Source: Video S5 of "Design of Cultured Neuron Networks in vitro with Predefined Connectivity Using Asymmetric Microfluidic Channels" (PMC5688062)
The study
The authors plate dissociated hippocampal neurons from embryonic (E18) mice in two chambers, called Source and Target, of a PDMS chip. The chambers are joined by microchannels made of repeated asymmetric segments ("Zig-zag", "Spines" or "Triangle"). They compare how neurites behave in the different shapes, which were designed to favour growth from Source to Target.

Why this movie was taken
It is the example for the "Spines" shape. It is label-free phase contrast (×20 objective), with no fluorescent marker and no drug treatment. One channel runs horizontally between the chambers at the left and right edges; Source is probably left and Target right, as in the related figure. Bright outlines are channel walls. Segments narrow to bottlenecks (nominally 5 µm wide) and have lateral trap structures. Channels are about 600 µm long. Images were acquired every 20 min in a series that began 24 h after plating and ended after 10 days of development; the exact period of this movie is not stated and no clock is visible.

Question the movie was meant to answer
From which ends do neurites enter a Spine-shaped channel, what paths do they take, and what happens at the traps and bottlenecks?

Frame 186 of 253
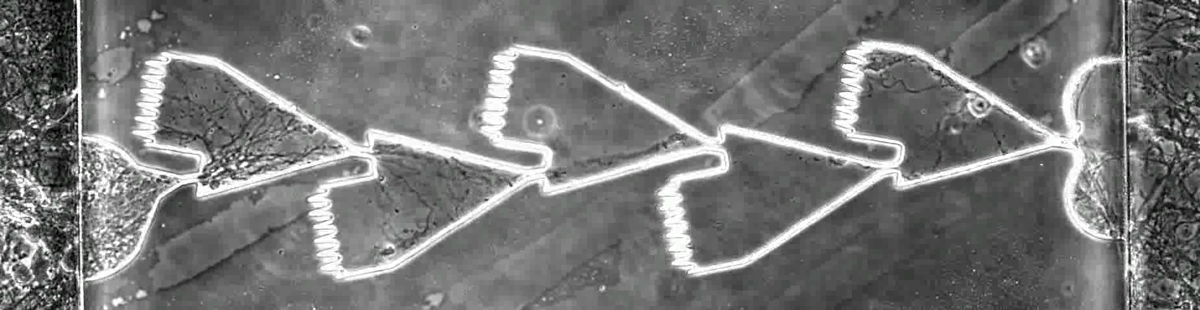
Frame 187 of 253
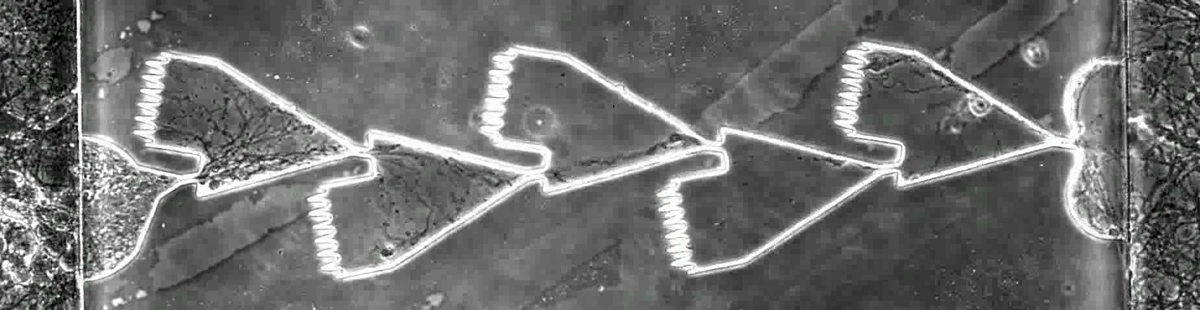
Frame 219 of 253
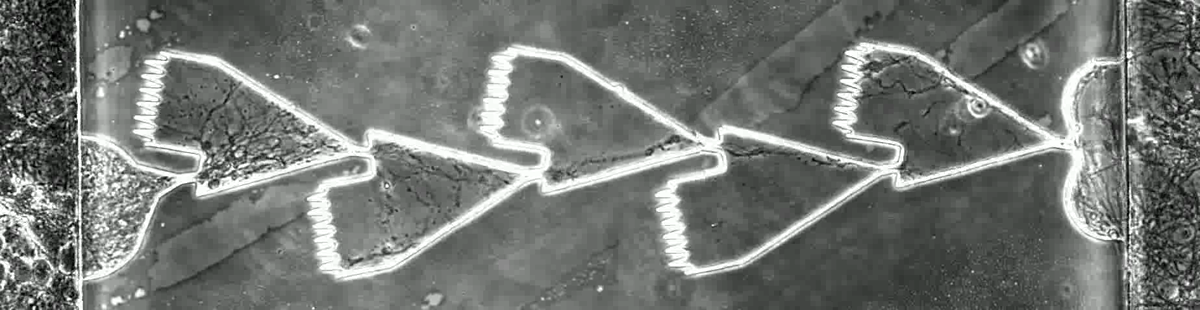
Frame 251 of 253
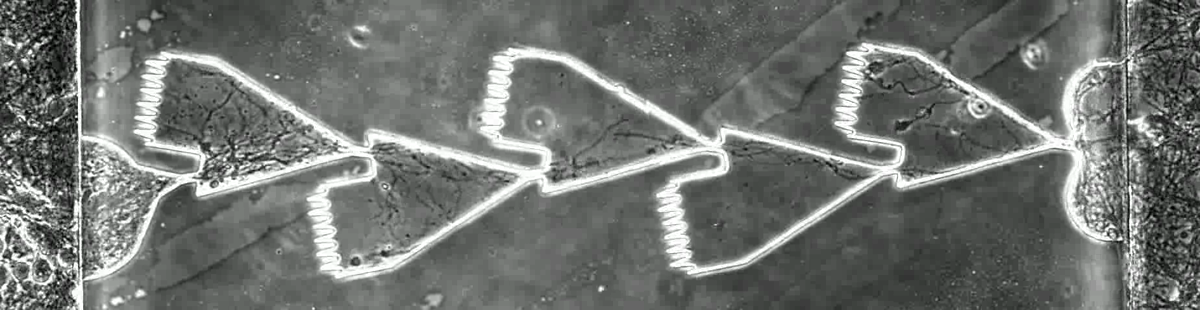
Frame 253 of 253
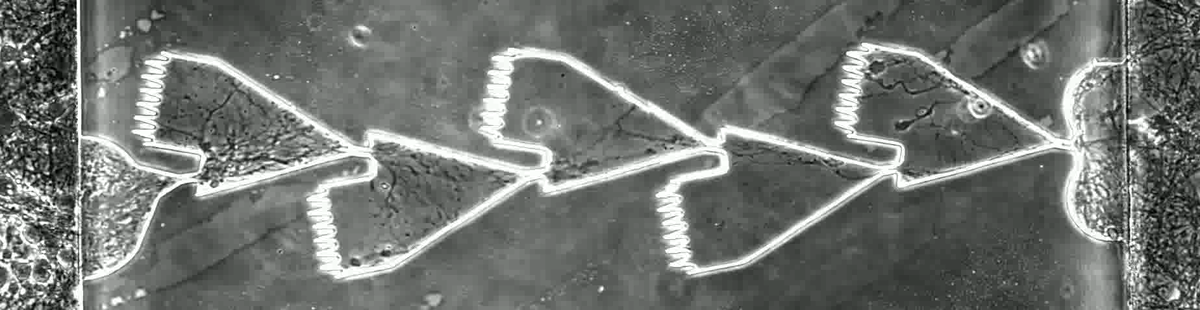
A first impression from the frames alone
The Source front advances much faster after overlapping with Target neurites. Seen, from the noted passage times: successive Source crossings were separated by tens of frames (about frames 17, 90, 138, 194-205 and 240). After the fifth throat the tip ran nearly the whole last segment in roughly ten frames. This happened after the Source and Target strands came to overlap along the fourth segment's upper wall, from about frame 213. Known from other work: axons can grow along other axons through adhesion molecules. Inference: Source neurites may have used the Target neurite as a track through the throat, or met a Target-side cue. Alternatives are a Target neurite that turned back, a chance fast run, or a hidden acquisition gap.

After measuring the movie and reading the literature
Late axon sprint, probably ordinary stop-and-go growth
One nerve fibre tip raced through the last segment of the channel, but only after stalling for several hours beside the opposing fibres, and fast runs (though mostly less fast) also occur where no opposing fibre is visible, so this single case gives no good evidence that meeting those fibres speeds growth.

Whether contact speeds growth cannot be tested here: there is one post-contact sprint, tips are unlabelled, and no channel has an empty Target chamber. What can be checked is the sprint itself and the order of events, and the order speaks against the proposed track.

The sprint is real. The growth cone can be followed by eye from the end of segment 4, through the fifth throat and along the lower wall. It covers about 99 µm in five frames (f239-244), about 20 µm per frame, then slows near the exit. Chamber and background changes give no sign of missing time.

The comparison with earlier crossings is weak. The movie has background breaks at 41/42, 89/90 and 186/187, and the 'frame 90' crossing sits on one: segment 2 is empty at frame 89 and occupied at frame 90. Direct tracking does show a slow Source tip in segment 3, 1.8 µm per frame.

While the Source bundle lay along the Target strand, its visible growth cone stalled for about 12 frames (f224-236). The sprint began as the tip left that strand over open floor. A fainter earlier tip seems to have been moving fast, about 10 µm per frame, already when it reached the strand.

Fast runs also occur with no visible opposing neurite: 4 of 6 hand-picked tips reach at least 7 µm per frame (S1 about 15, S3 12.7, S6 about 7, and the first Target tip in S5 about 10). Against my reading, none of the 6 clearly sustains 20 µm per frame for five frames; S3 gives 19 only with a doubtful step (f96-97), 13 without. Both S5 Source comparison tips were slow, and the fast Source tips are in other channel shapes, S3 being the one the paper finds fastest. Some help from contact, position or age is not excluded.

Inference: this is most likely one growth phase of a stop-and-go axon. Cultured hippocampal axons alternate growth at about 20 µm/h with pauses of 1-3 h (PMC4061854), though this run was about three times faster if frames are 20 min apart. The source paper plots mean velocities per segment (Fig. 4B) and describes opposing neurites growing alongside each other; I found no test of speed before and after contact. Figs 1, 2 and 5-7 were not opened as images. Two-colour labelling of many tips, with an empty-Target control, would settle the cause.

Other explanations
1. Target neurite as an adhesive track, about 10%. For: Target strands lie on segment 4's upper wall and just past the fifth throat before the run; the run is unmatched in S5. Against: the tip stalled in overlap and sprinted after leaving the strand. A strand hidden in the last wall's halo cannot be excluded.
2. Diffusible cue from the Target chamber, or another position or age effect of the last segment, about 10%. For: fastest near the Target and late. Against: the tip slows near the exit (f244-248); S3 is fast far from the Target. No empty-Target control.
3. Hidden acquisition gap at f239-244, under 2%: chamber and background changes are steady.
4. A Target neurite that turned back, about 3%: the bulb with its trailing shaft is followed from segment 4 through the throat, but origin before f224 is lost in the bundle.
5. Growth along earlier Source axons: possible in segment 4 and the throat, untested, and could combine with the main explanation.

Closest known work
Nearest: PMC4061854 (opened, passages): cultured rat hippocampal axons alternate growth (about 20 µm/h) and 1-3 h non-growth phases. Same stall-and-run pattern; differs in open culture and a slower rate. Left as new: only one unusually fast run in a channel, with no established cause.
PMC5688062 (opened): same movie; mean velocities and side-by-side growth; no single-tip stop-and-go or contact-linked speed found.
PMC2278142 (opened, passages): zebrafish MLF axons average 14 µm/h, slower with TAG-1 knockdown; abstract reports positive axon-axon interactions. In vivo, different cells.
PMC5478281 (opened, passages): axon shafts zipper together; bundling, not tip speed.
PMC11497309 and PMC3639936 (search openings only): axons in PDMS channels follow edges; opposing commissural axons cross independently.

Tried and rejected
The whole-channel x-kymograph recovered the segment 3 front but missed the late tip at the wall halo; path kymographs and baseline subtraction replaced it. The automatic tip detector failed on S3 and S1 because of wall flicker, so those tips were read by eye. A hidden gap during the sprint was tested and rejected. Whether Target strands line the last lower wall could not be decided. S2 and S4 were not tracked; S4 begins with strands already overlapping. A systematic survey of all tips, with and without contact, was not done.

